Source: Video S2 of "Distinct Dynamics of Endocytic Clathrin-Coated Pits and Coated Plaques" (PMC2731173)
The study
The authors film fluorescently tagged clathrin and its partner proteins in living cultured mammalian cells, and compare how clathrin assemblies behave on the free (top) surface and on the adherent (bottom) surface, which touches the coverslip.

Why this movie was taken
It is the bottom-surface recording; a companion movie shows the top surface. The cell is a Swiss 3T3 mouse fibroblast stably expressing clathrin light chain a fused to DsRed (LCa-DsRed), with no drug or other treatment mentioned. Single panel, one channel in greyscale: bright spots are clathrin assemblies. Clathrin also coats some internal membranes such as endosomes, so not every spot need be at the plasma membrane. Spinning disk confocal microscopy, 100-ms exposure, one frame every 5 s; 200 frames, with a printed clock (h:min:s) running from 00:00:00 to 00:16:35. No scale bar is visible in the frames supplied.

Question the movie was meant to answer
How do individual clathrin spots at the adherent surface behave over time, in brightness, duration and position?

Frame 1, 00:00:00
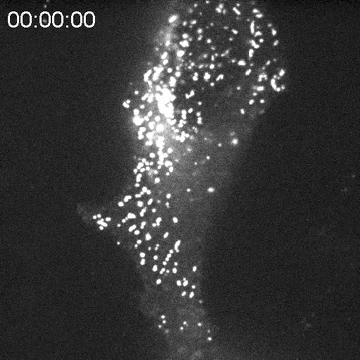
This fibroblast gathers cargo at its adherent membrane by assembling clathrin, three-legged triskelia that polymerise into a lattice on the cytosolic face, held to lipid and receptors by adaptors such as AP-2. In a conventional coated pit, known from other work, the lattice curves as it grows, dynamin cuts the neck, and the vesicle sheds its coat, usually within about a minute or two. Many cultured cells also carry larger, flatter clathrin plaques on the surface facing the substrate, which can last many minutes and whose internalisation often depends on actin. LCa-DsRed reports clathrin light chain, so the movie can test which behaviour dominates here, though losing a spot would not by itself prove that a vesicle formed.

At the start, the cell already holds hundreds of assemblies, unevenly distributed: dense along one side and in the broad end, sparse in the opposite flank and the narrow tail. Small faint spots coexist with intense, elongated or curved ones, which suggests plaques or clustered pits too close to resolve. The brightest mass may include endosomal or Golgi clathrin, and saturation hides differences among its members. The haze filling the cell body is probably unassembled triskelia plus out-of-focus clathrin. Lifetimes cannot yet be judged.

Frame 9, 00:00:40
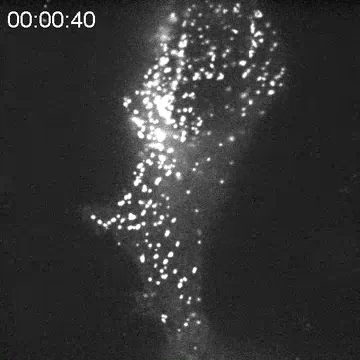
Within 40 s, the adherent surface shows a mix of behaviours rather than a uniformly static lattice. Many assemblies persist with only small displacements, including the vertical row in the broad end and several tail spots, so the cell keeps its dense and sparse zones. Persistence this short fits both ordinary pits and plaques.

Other assemblies remodel quickly. The curved one at the broad margin separates into distinct spots within about 15 s, and the cluster in the side protrusion opens into a chain. That weakens the plaque reading for these two and favours several neighbouring structures, though splitting of clathrin-bearing endosomes is also possible.

In the sparse flank, two small spots stay nearly fixed, whereas a bright one shifts, blurs and is lost within about 20 s. Another appears, moves toward the cell edge and fades. Such travel is unusual for membrane-anchored coats, so these are probably clathrin-bearing endosomes leaving focus; their loss should not be counted as endocytosis.

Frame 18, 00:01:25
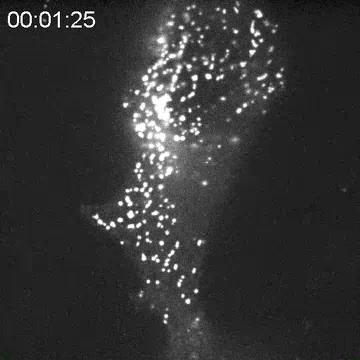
The cell keeps the same clathrin-rich territories while individual assemblies within them grow, rearrange or vanish. The chain in the side protrusion, the row bordering the dark zone and the vertical row in the broad end have now been visible for most of 85 s. That still overlaps the lifetime of an ordinary pit, and a lasting group could hide exchange among close neighbours.

Near the broad end's outer margin, a faint pair of assemblies brightens over about 30 s while staying almost in place. This fits triskelia being added to growing coats, although a clathrin-bearing endosome settling into focus could look similar.

In the sparse flank, one assembly holds position for about 30 s while a second appears beside it. The first then shifts, blurs and is lost within 15 s, leaving the newcomer. The first could be a coated vesicle or an endosome leaving the focal plane; without a membrane or cargo marker, the movie cannot distinguish them.

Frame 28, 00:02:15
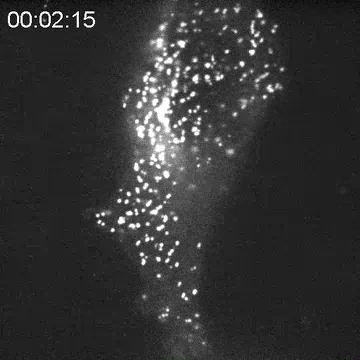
Individual coats now turn over within clathrin-rich territories that persist. The vertical row in the broad end keeps its outline at 2 min 15 s, beyond the usual life of an ordinary pit, so long-lived coats or plaques become more plausible there, though replacement at the same sites is not excluded. The side-protrusion chain behaves differently: between about 1:40 and 2:00 it breaks into a looser group, showing that a lasting group need not mean lasting members.

An isolated assembly in the dark zone fades over roughly 25 s while nearly stationary. That fits a coated vesicle departing or uncoating, or an abortive coat disassembling, but focus loss is possible. The sparse-flank newcomer also dims and is lost by about 2:00.

A blurred body nearby persists while drifting tailward, more like a clathrin-bearing endosome than an anchored coat. Beside it a sharp pair strengthens, and the tail gains several discrete spots, probably fresh assembly or structures arriving in focus.

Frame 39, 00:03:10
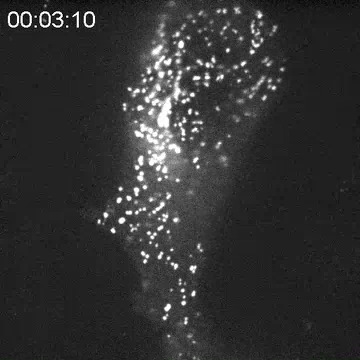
The cell keeps some clathrin sites past three minutes while reshaping others, so its adherent surface seems to combine slow and fast assemblies. The row bordering the dark zone and an intense spot at the base of the side protrusion barely move, which strengthens the case for long-lived coats or plaques there, although replacement in place remains possible. The vertical row in the broad end also persists, but its lower spots regroup into a hook over the last 20 to 30 s.

In the sparse flank, two faint assemblies brighten over about 40 s with little displacement, as expected if coats are recruiting triskelia; a tail cluster strengthens similarly. Spots near the broad margin align into a streak, perhaps neighbouring coats guided by cytoskeleton or adhesions, or a clathrin-bearing tubular endosome.

The brightest mass narrows and a strand beside it strengthens, favouring mobile internal membrane over a fixed plaque. The blurred body keeps drifting tailward, still endosome-like.

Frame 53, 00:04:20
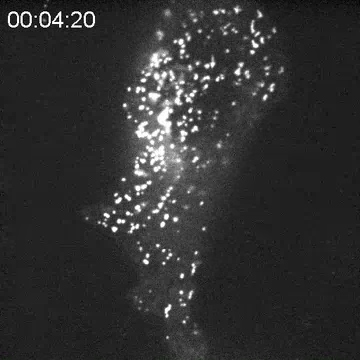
The cell keeps reorganising its internal clathrin faster than its most stable surface assemblies. Within 35 s the brightest mass and its strand break up: the strand resolves into spots, a loop forms above the mass, and the mass becomes C-shaped before shrinking. This supports a tubulovesicular endosomal or Golgi compartment, although overlapping neighbours could contribute. The streak near the broad margin also disperses, within about 25 s, which weakens any idea of a fixed linear scaffold.

The tail's largest assemblies stay at their sites but not as single bodies. The one nearest the thin bulge splits by 3:30 and has regrouped into a short elongated body by 4:10, while the one on the opposite margin draws out into a column, so both are more likely tight clusters of coats than single plaques. The intense spot at the base of the side protrusion likewise becomes a pair.

Beside the tail, the thin bulge visible since the start, and slightly withdrawn near 2:00, holds nearly constant extent. It carries no sharp spots from about 3:30 to 4:00, then several small faint ones by 4:10 to 4:20. The cell has probably begun a new round of coat assembly on this lamella, where an earlier assembly had come and gone, though vesicles entering focus could look similar.

The blurred body stops drifting and dims near the end.

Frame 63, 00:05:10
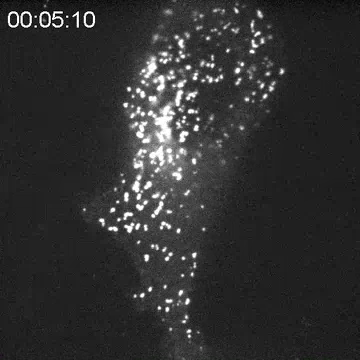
The cell appears to be equipping its thin tail bulge with clathrin. The faint spots seen there at 4:20 give way to fewer, more intense ones, and by 5:10 three stand along the bulge. This strengthens the case for coats growing by triskelion addition on adherent membrane that had been bare a minute earlier, though merging neighbours or vesicles coming into focus remain possible.

The large tail cluster next to the bulge spreads into a short chain at about 4:50 and into separate spots by 5:10, as a tight group of coats would. The diagonal chain inward from the side protrusion also breaks up and partly regroups into a short streak. By contrast, the row bordering the dark zone and the broad-end vertical row remain recognisable beyond five minutes, and an isolated spot above the tail stays almost fixed.

Among the dense central clathrin, the loop opens into spots by about 4:45 while the brightest mass extends tailward, as mobile endosomal or Golgi membrane would.

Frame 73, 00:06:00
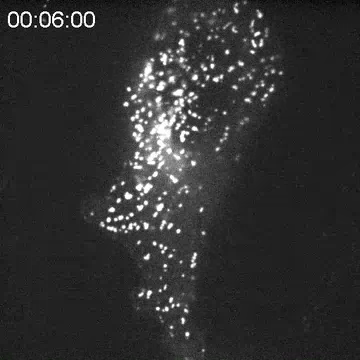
The cell now seems to be adding clathrin in its sparse flank. Near the dark zone, a few faint spots become a line of about four by 5:25, sharpen over the next 10 to 20 s and hold nearly the same places to 6:00, which fits neighbouring coats growing side by side on anchored membrane. Their alignment may follow an adhesion or actin bundle, and coats or endosomes settling into focus remain possible.

Elsewhere, old sites lose members. The row bordering the dark zone keeps its outer spots, but its inner part thins by 6:00, so even this long-lived candidate behaves partly as a group of separate coats. In the tail bulge, three spots become two, by merging, displacement or loss. The short streak near the side protrusion shrinks to a compact assembly with smaller neighbours. The isolated spot above the tail and the broad-end vertical row still persist, although the row's lower part rearranges again.

The central mass stays bright while its strand breaks into spots, as endosomal or Golgi membrane might.

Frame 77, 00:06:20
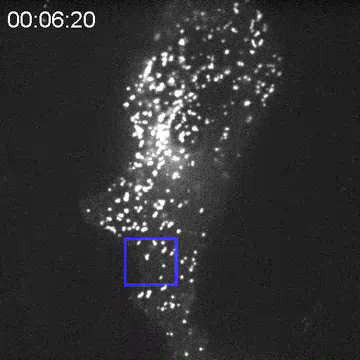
The cell holds its sparse upper-tail coats nearly still over these 20 s while neighbouring clathrin rearranges. The authors' box, added from 6:10, encloses this area. Its largest assembly stays in place and most small spots are still recognisable, with only slight regrouping toward the side protrusion. Such stability suggests membrane-anchored coats, but 20 s cannot separate pits from plaques.

Along the tail's opposite margin, a compact column loosens into separate spots while two faint neighbours strengthen by 6:10 and persist. The column was therefore probably several neighbouring coats, and the strengthening spots fit triskelion addition or entry into focus. In the side protrusion, a bright inner assembly opens into a small ring of spots, which points to a cluster or a clathrin-bearing endosome rather than one rigid lattice.

The sparse-flank line does not last as a unit: its tailward member dims by 6:20 while the others draw closer. That weakens my picture of coats fixed along a straight scaffold.

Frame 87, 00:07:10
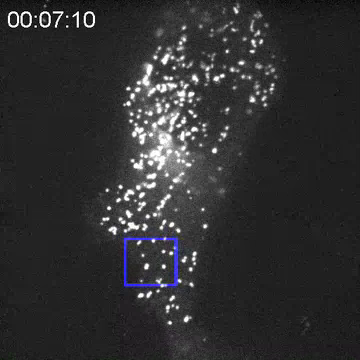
The cell now moves one boxed coat and starts another near the place it left. The largest coat slides a short way tailward between about 6:35 and 6:50 and then stops, as membrane or cortex carrying an anchored coat might. From about 6:45 a faint spot, slightly offset from the old position, rises out of background and strengthens steadily until 7:10 with almost no displacement. So gradual a rise from nothing fits a new lattice recruiting triskelia better than a fragment shed by the old coat. Another boxed spot, toward the opposite tail margin, also strengthens almost in place, as a growing coat would.

In the sparse flank, a small assembly becomes intense by 6:55 with little displacement and lasts to 7:10, again consistent with triskelion addition.

Inward from the side protrusion, loose spots become a diagonal row by 6:35 that remains recognisable to 7:10. Neighbouring coats along an actin bundle or a beaded endosomal tubule could produce it. The central strand meanwhile fragments and the mass becomes a small ring, as mobile internal membrane might.

At the tail's far end, two spots are lost early, possibly by uncoating or leaving focus.

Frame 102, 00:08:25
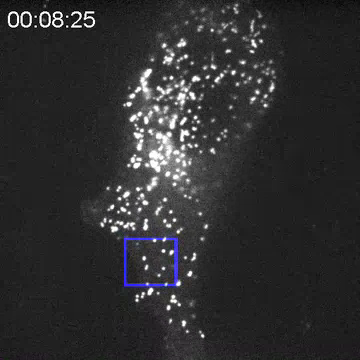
The cell replaces coats one after another at a boxed tail site while its neighbours persist. Toward the tail's opposite margin, one spot seems merely to stay, but it is renewed twice: at 7:15 to 7:20 a second spot stands beside the first and takes over, and at about 8:10 a third appears beside the second. The authors number these as three successive pits in one hot spot in their zoomed companion movie. Holding a place therefore need not mean one anchored coat; this patch of membrane probably starts new pits repeatedly.

The coat begun at 6:45 behaves differently. It strengthens until about 7:50, when the display saturates, and stays nearly put, so it now looks like its larger neighbour, which has shrunk slightly. It is clearly a separate growing coat. A corner spot nearly disappears, by uncoating or loss of focus.

At the tail's far end, a faint spot sharpens by 7:20 and persists, compatible with new assembly where spots had vanished. The diagonal row inward from the side protrusion scatters, arguing against a lasting scaffold.

The central ring closes into a compact mass by 7:35, then loosens into haze and spots, as internal membrane might. A blurred body near the sparse flank's edge shifts back and forth, more like an endosome than a coat. Spot-free haze strengthens beyond the side protrusion, probably a spreading lamella or ruffle.

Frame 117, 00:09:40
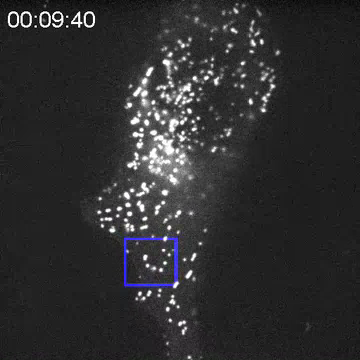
The cell keeps two boxed coats almost fixed while pits come and go beside them. The former largest coat and the one begun at 6:45 hold position to 9:40. The latter is now nearly three minutes old, which is long for an ordinary pit. Nearer the opposite tail margin, the third coat of the hot spot persists. From about 9:15 a new spot rises steadily out of background between the two groups and with other spots completes an arc. This is the time course expected of a pit recruiting triskelia, so the arc is probably several coats of different ages rather than one structure.

In the sparse flank, a fixed assembly persists throughout. It dims around 8:40 and strengthens again from about 9:00, as a long-lived coat losing and regaining clathrin would, although overlapping neighbours could do the same. A blurred body instead leaves the central mass, drifts into the flank over about 35 s and later dims, more like an endosome leaving focus.

Along the dense side of the broad end, a curved assembly straightens into a beaded row by 9:00, either neighbouring coats or a tubular endosome. Faint spots appear farther along the tail, probably new assembly or entry into focus.

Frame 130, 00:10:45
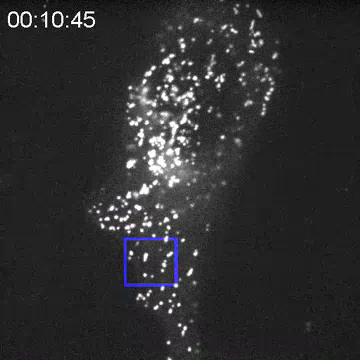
The cell loses several boxed coats abruptly while one long-lived coat stays. The former largest coat, at least three minutes at its stopping place, is intense at 9:45 and gone at 9:50. The new member of the arc, which grew from about 9:15, holds its brightness to 10:15 and is gone at 10:20: about 65 s in all, a typical pit lifetime. So complete a loss within one 5-s interval, while neighbours stay sharp, suits a coat leaving and shedding clathrin as a unit. The arc dissolves with it. The coat begun at 6:45 remains and appears to elongate from about 9:55. The authors mark the extra end as an independent pit growing alongside, so this is not the lost companion merging. Spots near the protrusion-side margin also strengthen by 10:35, as growing coats would.

In the sparse flank, the fixed assembly stays nearly still until about 10:10, more than three minutes after it became intense, then is lost by 10:20, perhaps in the same way. Many faint spots appear tailward of it by 10:35 to 10:45, either nascent coats or small vesicles entering focus.

Along the dense side, separate spots align into a beaded chain by 10:00, whose lower end condenses into a compact assembly by 10:25; fusing or contracting endosomes, or crowding coats, could do this. A beaded chain also lines the broad end's outer margin. The broad-end vertical row persists, though individual members may have exchanged.

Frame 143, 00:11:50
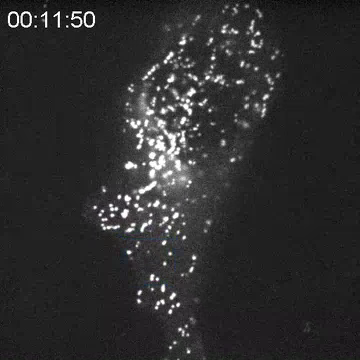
The cell clears its longest-held boxed coat. First the small neighbour grown beside it since about 9:55 is lost by about 11:05 to 11:10, leaving one compact spot; the authors mark that neighbour as a separate pit, so this is not the long-lived coat shrinking. The remaining coat stays fixed and intense until 11:25, weakens by 11:35 and is gone at 11:40. It has lasted nearly five minutes since 6:45, and the authors label it a plaque. After so long, a loss within about 10 to 15 s fits a coat internalised and uncoated as a unit, perhaps with actin's help, although rapid disassembly is possible. Nearby spots stay sharp, so a general focus change is unlikely. From 11:45 a faint spot appears slightly to one side of the vacated site, possibly a new coat. Near the box's tailward edge, a small assembly strengthens by 11:20 and later shows a close companion, as growing coats would.

Inward from the side protrusion, separate bodies form a beaded row by 11:20, then a straight rod by 11:30. Diagonal alignments have formed in this region before, but this rod lies at a different place and angle from the row last seen there, so it gives no support for one persistent scaffold. A tubular endosome or crowded coats would fit.

Many of the faint sparse-flank spots fade without intensifying, which suggests passing vesicles or abortive coats.

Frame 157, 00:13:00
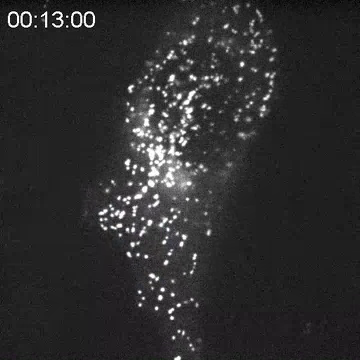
The cell takes apart linear clathrin arrangements while adding discrete assemblies in the tail. The rod inward from the side protrusion holds until 12:00, shortens by 12:15 and separates into spots by 12:25. That fits a clathrin-bearing tubule fragmenting, or neighbouring coats separating, and argues against a stable scaffold holding it together. The beaded row on the broad end's dense side also disperses, whereas the outer-margin chain stays recognisable, although its members may have exchanged.

Within the formerly boxed upper tail, the faint spot beside the site vacated at 11:40 strengthens nearly in place through 12:10 and remains at 13:00, as a growing coat would; the cell has probably started a new coat close to where the long-lived one ended. Lower down, a spot near the opposite margin sharpens by 12:15, and by 13:00 several small spots form an arc with it. New coats along a shared adhesion or membrane contour could produce this, as could vesicles entering focus.

In the sparse flank, a blurred body visible from about 12:25 to 12:50 then dims, more like an endosome leaving focus than a completed pit.

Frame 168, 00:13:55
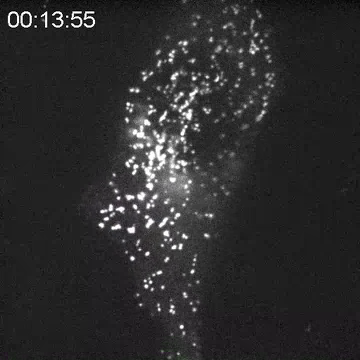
The cell reorganises its central clathrin while tail arrangements again prove temporary. At the mass's tailward edge, several intense bodies stay grouped until about 13:35, then thin out over 20 s to one prominent spot, while the haze around it remains. Endosomal or Golgi carriers leaving the focal plane would explain this better than many adherent coats completing together. Short upright rods in the mass also break up, as remodelling tubules might.

In the tail, the arc of small spots no longer exists by 13:55, which weakens the idea that a lasting adhesion or membrane contour aligned those coats. The intense upper-tail assembly at the opposite margin weakens abruptly between 13:35 and 13:40 but leaves a short line of small spots, as if one member of a cluster had internalised, disassembled or left focus. A neighbouring elongated assembly divides into separate spots and is compact again by 13:55.

In the sparse flank, a faint spot strengthens by 13:30, then becomes an elongated pair after a slight shift, fitting neighbouring growing coats or a mobile endosome. A curved body beside the outer margin instead dims within about 20 s, more endosome-like. The outer-margin chain persists, though its members may be exchanging.

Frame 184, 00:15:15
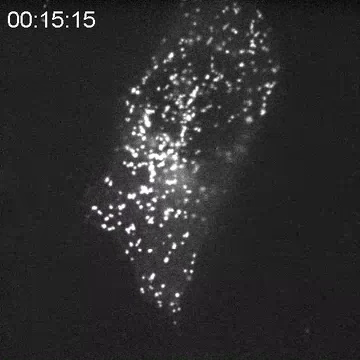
The cell is now retracting its tail, carrying clathrin-bearing membrane back toward the body. At 13:55 the tail's haze and spots still run out of view; by 14:35 it has tapered to a point, and by 14:50 its tip has withdrawn well into the field, after which it shortens only slightly. No bright assemblies remain on the vacated substrate, while spots crowd near the new tip. Actomyosin contraction with release of rear adhesions would explain this, though neither is labelled. Spot displacement or loss here therefore cannot be read simply as coat behaviour; some assemblies may have been dragged, or internalised as membrane was withdrawn.

Meanwhile the outermost assemblies in the side protrusion lie farther out by 15:15, so the cell may be advancing there. In the sparse flank, most sharp spots disappear and blurred bodies remain, perhaps because membrane lifted.

A curved beaded row tailward of the central mass is evident at 14:10 and 14:20 but dispersed by 14:35, as a fragmenting tubule or briefly aligned vesicles might be. The outer-margin chain stays recognisable.

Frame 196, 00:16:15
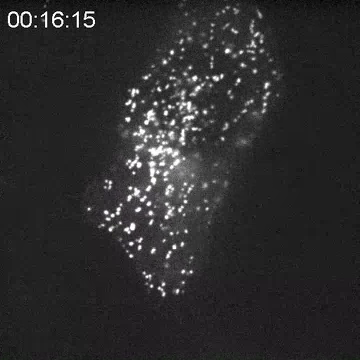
The cell keeps withdrawing its tail, now in a slower, steady phase: the tip recedes a little in almost every frame, and its point becomes a blunt edge lined with clathrin spots. No bright assemblies remain behind on the vacated substrate, so coats near the edge were probably carried inward, internalised or disassembled; the movie cannot say which.

Along the sparse-flank side of the dark zone, scattered spots form a beaded row by about 15:45 that persists to 16:15. Neighbouring coats growing on anchored membrane would fit, as would a clathrin-bearing tubule. Some sharp spots also reappear in the flank, which weakens my suggestion that its membrane had lifted, while an elongated blurred body there still looks endosomal.

In the side protrusion, a pair resolves into four spots by 16:05, again showing that an intense assembly can be a cluster. The central strand breaks into beads, as internal membrane might. The broad-end vertical row remains recognisable after 16 minutes, though its members may have been exchanged.

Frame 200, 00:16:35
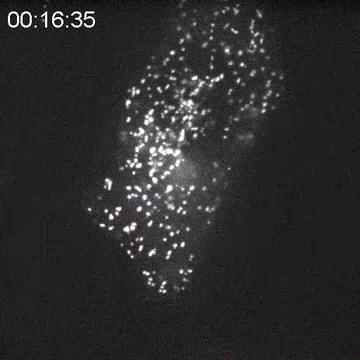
The cell ends the recording still regrouping clathrin within seconds, while the tail tip withdraws only slightly. In the side protrusion, four separate spots draw together into a small hook by 16:35. Close coats on mobile membrane or a remodelling endosome fit this better than one rigid plaque. The column tailward of the central mass loosens into spots, as fragmenting tubules or separating vesicles might. The row on the sparse-flank side of the dark zone also scatters by 16:35, so my reading of it as coats on anchored membrane now looks weaker.

The vertical row and outer-margin chain in the broad end remain recognisable. Across the movie, then, this adherent surface combines persistent sites with brief, mobile or regrouping assemblies. In the boxed tail, spots sparse enough to follow separated three cases: pits gone within about a minute, a site that launched pits in succession, and a coat held nearly five minutes and then lost abruptly, compatible with late internalisation. In the crowded rows clathrin alone cannot separate plaques, repeated pit formation at one site and endosomes, and nowhere does it prove internalisation.

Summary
This fibroblast recruits cytosolic clathrin triskelia into lattices at its adherent membrane; from other work, adaptors link them to lipid and cargo, and clathrin also coats endosomes and Golgi membrane. At 00:00 hundreds of assemblies already crowd one side and the broad end, leaving one flank sparse, a pattern largely kept to 16:35. Within it, the vertical row near the broad end's margin remains recognisable throughout, while curved assemblies, chains and arcs form and break up, often within tens of seconds. The central mass becomes a ring by 7:10 and later fragments, probably as internal membrane remodels. A thin tail bulge, present from the start and bare of spots by 3:30, gains assemblies from about 4:10. In the upper tail, one coat starts from background at 6:45, holds almost still and is lost between 11:25 and 11:40, while pits beside it come and go. From about 14:35 the tail retracts, probably by actomyosin contraction and adhesion release, leaving no bright assemblies behind.

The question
The movie answers this in large part: two kinds of coat share the adherent surface. Most spots are brief. Tracked automatically, assemblies that begin and end during the movie last a median of 50 to 60 s; one in the upper tail grows, holds and disappears at once within about 65 s (9:15 to 10:20), as coated pits do. A minority, about 8 to 16% depending on how strictly spots are linked, last over three minutes. The same tracking finds under 1% in the companion movie's BSC1 cells, which the authors say lack plaques, and about 12% in its U373 cells. The clearest long-lived coat, labelled a plaque by the authors, lasts nearly five minutes almost fixed and is then lost within 10 to 15 s, perhaps by internalisation. Long-held sites need not hold one coat: at one upper-tail site three pits replace one another (about 6:15 to 8:25). Other spots drift or blur, more like endosomes. Crowding, saturation, a gradual loss of signal that is probably bleaching, and endosomal clathrin limit brightness histories and lifetimes in the dense regions, and clathrin alone cannot prove internalisation.

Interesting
1. Retraction leaves no bright clathrin behind, and spots line the blunt tail tip (15:15 to 16:35). The cell may drag, internalise or disassemble coats as adhesions release. The clearance is clear; its mechanism is not. Imaging clathrin with AP-2, paxillin and a membrane marker, with and without dynamin or myosin II inhibition, could separate these.

2. At several broad-end sites, in the vertical row and the row bordering the dark zone, clathrin signal never falls to background for over 16 minutes and barely moves. Each could be a plaque anchored by integrins, since αvβ5 is needed for plaque assembly in HeLa cells (PMC6148028), or a hot spot whose pits overlap in time. Unbroken signal leans toward plaques, but I am confident only of the site's persistence. TIRF of AP-2, integrin β5 and dynamin, plus photobleaching recovery and correlative electron microscopy, would test it.

3. Beaded rows form and scatter inward from the side protrusion (6:35, 11:20 to 12:25), not at quite the same place or angle. They could be tubular endosomes or coats briefly aligned by cytoskeleton. I lean weakly toward endosomes. Co-imaging endosomal markers, AP-2, actin and microtubules would distinguish them.

